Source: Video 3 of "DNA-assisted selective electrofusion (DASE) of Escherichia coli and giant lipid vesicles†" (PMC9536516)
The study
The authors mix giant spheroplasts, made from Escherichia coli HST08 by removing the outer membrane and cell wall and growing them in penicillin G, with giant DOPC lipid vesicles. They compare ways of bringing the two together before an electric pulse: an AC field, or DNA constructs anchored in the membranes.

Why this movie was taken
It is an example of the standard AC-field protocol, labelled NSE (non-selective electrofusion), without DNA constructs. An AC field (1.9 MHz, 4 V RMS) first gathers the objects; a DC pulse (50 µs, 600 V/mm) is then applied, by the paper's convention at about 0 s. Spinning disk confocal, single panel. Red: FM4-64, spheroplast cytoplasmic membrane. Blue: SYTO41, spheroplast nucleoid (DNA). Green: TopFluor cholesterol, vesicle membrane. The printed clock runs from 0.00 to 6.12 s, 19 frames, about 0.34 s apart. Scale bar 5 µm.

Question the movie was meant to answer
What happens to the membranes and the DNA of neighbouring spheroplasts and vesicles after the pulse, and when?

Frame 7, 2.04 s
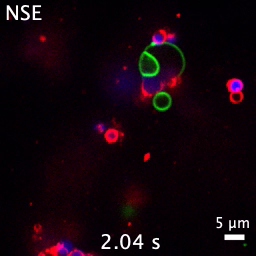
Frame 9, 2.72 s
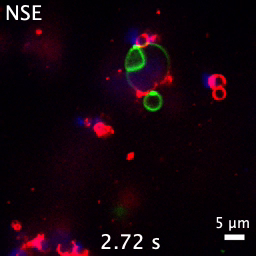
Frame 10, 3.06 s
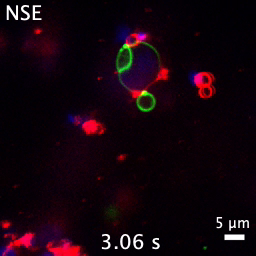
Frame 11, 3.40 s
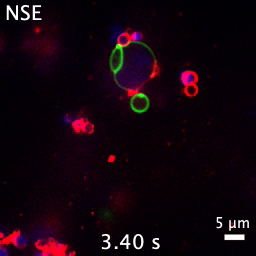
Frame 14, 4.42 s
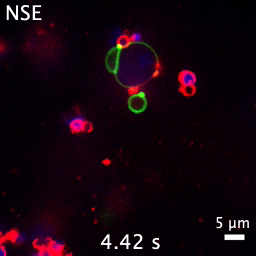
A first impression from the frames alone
An unfused spheroplast becomes a DNA-poor ghost while its membrane ring stays closed. Seen: a compact SYTO41 body fills this spheroplast through frame 6. By frames 9-10 there is only a diffuse cloud beside it, and from frame 11 its lumen stays dark inside a sharp, round FM4-64 ring, while the touching bleb keeps a compact SYTO41 spot. Caution: in frames 8-9 the sideways displacement of SYTO41 is about the distance the chain moves to the next frame, so capture offset could explain its apparent position outside the ring. The cloud still lies outside in frames 10-11, when motion slows, and the lumen never refills, so real loss is well supported from about 3.06 s. Inference: a pore wide enough for loosened DNA or RNA opened and resealed within about a second, without fusion or collapse. This would be a side reaction of the pulse that makes empty membrane shells.

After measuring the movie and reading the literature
Some pulsed spheroplasts expel DNA but keep membrane
After an electric pulse, four of six selected wall-less E. coli cells were seen to push their stained DNA outside, and two of those four kept a clear round membrane ring, but whether that ring is sealed was not tested.

Electrofusion should pour a spheroplast's contents into a vesicle. Here the issue is what else a pulsed spheroplast can do. No z-stack, permeability marker or pulse-free control exists in the movies opened, so cause and resealing are not directly tested.

In the main movie a small spheroplast at the top of a chain is full of SYTO41 through frame 6. Later its ring is sharp, its interior much dimmer, and a cloud lies beside it. Lumen signal falls from about 180 to 57 at frame 12 and 40 at frame 19, against 7-14 for an empty ring: roughly four fifths lost, not all.

The first reader's caution was sound. Colours were taken one after another, and a second spheroplast shows a 5-8 px offset in frames 8-11 that disappears by frame 12. Registered on the bleb, the DNA is still inside at frame 8 and leaves from frame 9. Frames 12-19 stand without correction.

I measured six spheroplasts, chosen by eye. Four moved nucleoid material outside: this one, one in s007 and two in s005. In the two Z-DASE movies the change occurs in a single frame, the frame where fusion begins. For example, 239 falls to 38 inside while 6 rises to 248 alongside. Expelled bodies have little membrane stain and can last four seconds. Two of six did not show it: the main movie's right spheroplast kept its DNA inside, and one in s005 lost DNA and membrane signal with no body visible. Another, seen by eye in s007, lost its ring.

A clear round ring persists in only two of the four. Even there, one focal plane cannot prove closure, and the main ring continues shrinking. 'Without fusion' is also weaker than first stated. In s007 the neighbouring vesicle's membrane later loses green and gains some red, and beside one s005 spheroplast a vesicle gives way to a red circle. An abortive fusion pore is thus a live rival.

The paper contains these fields in Figs S3 and 5 but describes spreading only in fused cells; its Fig. 8 leakage control sits beside one fusing pair. Explosive lysis of wall-deficient bacteria, the nearest work opened, destroys the cell. What is left as new is a few direct images of nucleoid ejection with membrane surviving. A z-stack and an impermeant dye added after the pulse would decide whether the shell closes.

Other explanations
1. Channel lag alone (under 5%): accounts for the offset in frames 8-11, not frames 12-19, nor the nearly stationary s005 and s007 cases.
2. Focus or rotation hiding an intact nucleoid (about 5% here): ring sharp, cloud lateral; strongly disfavoured by the s005 and s007 ball positions.
3. Passage into the bleb (under 5% as main route): bleb brightening began before the pulse and the cloud lies on the other side.
4. A burst cell replaced by a neighbouring empty shell (about 5%): ring is continuous frame to frame.
5. Bleaching or dye loss: cannot make a cloud outside; may add to later fading.
6. Persistent out-of-plane hole, i.e. lysis without resealing (about 50%): not excluded. It rivals only the resealing claim.
7. Abortive or transient fusion with the neighbouring vesicle opens the membrane, rather than an independent pulse pore (about 25%): supported by the vesicle changes; not excluded.

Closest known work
Nearest opened: PMC4834629 (passages): wall-deficient round P. aeruginosa cells explode and release DNA. Same: DNA exit without wall support. Different: endolysin-driven and the cell is annihilated, versus an electric pulse and a persisting ring. New: direct images of a pulsed spheroplast with its nucleoid outside and a ring left behind (2 clear rings among 4 relocations).
PMC9536516 (source, opened): same data; reports transfer on fusion and little leakage during fusion, not this loss.
Openings only, not opened: PMC8289217 (phage-driven explosive lysis in E. coli); PMC11126076 and PMC8231862 (E. coli ghosts by lysis protein E; DNA-poor envelopes, but walled and genetic); PMC4759816 (bacterial electroporation by SYTOX entry, not DNA exit); PMC4167692 (vesicle-HeLa electrofusion).
Nine searches found no direct match; they cover only openly licensed titles and abstracts.

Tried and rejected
Taking frames 8-10 at face value: rejected, largely lag. Right spheroplast as a second case: rejected, blue stays inside. Two further s007 candidates not counted: the ball at (134,139) had no clean pre-pulse lumen tracked, and the large spheroplast (232 to 90) still holds blue, the nearby spot's origin being unknown. A further s007 spheroplast, seen by eye, ends as diffuse blue with its ring lost: against membrane survival as a rule. Post-minus-pre maps were used only as locators. No population frequency was attempted.

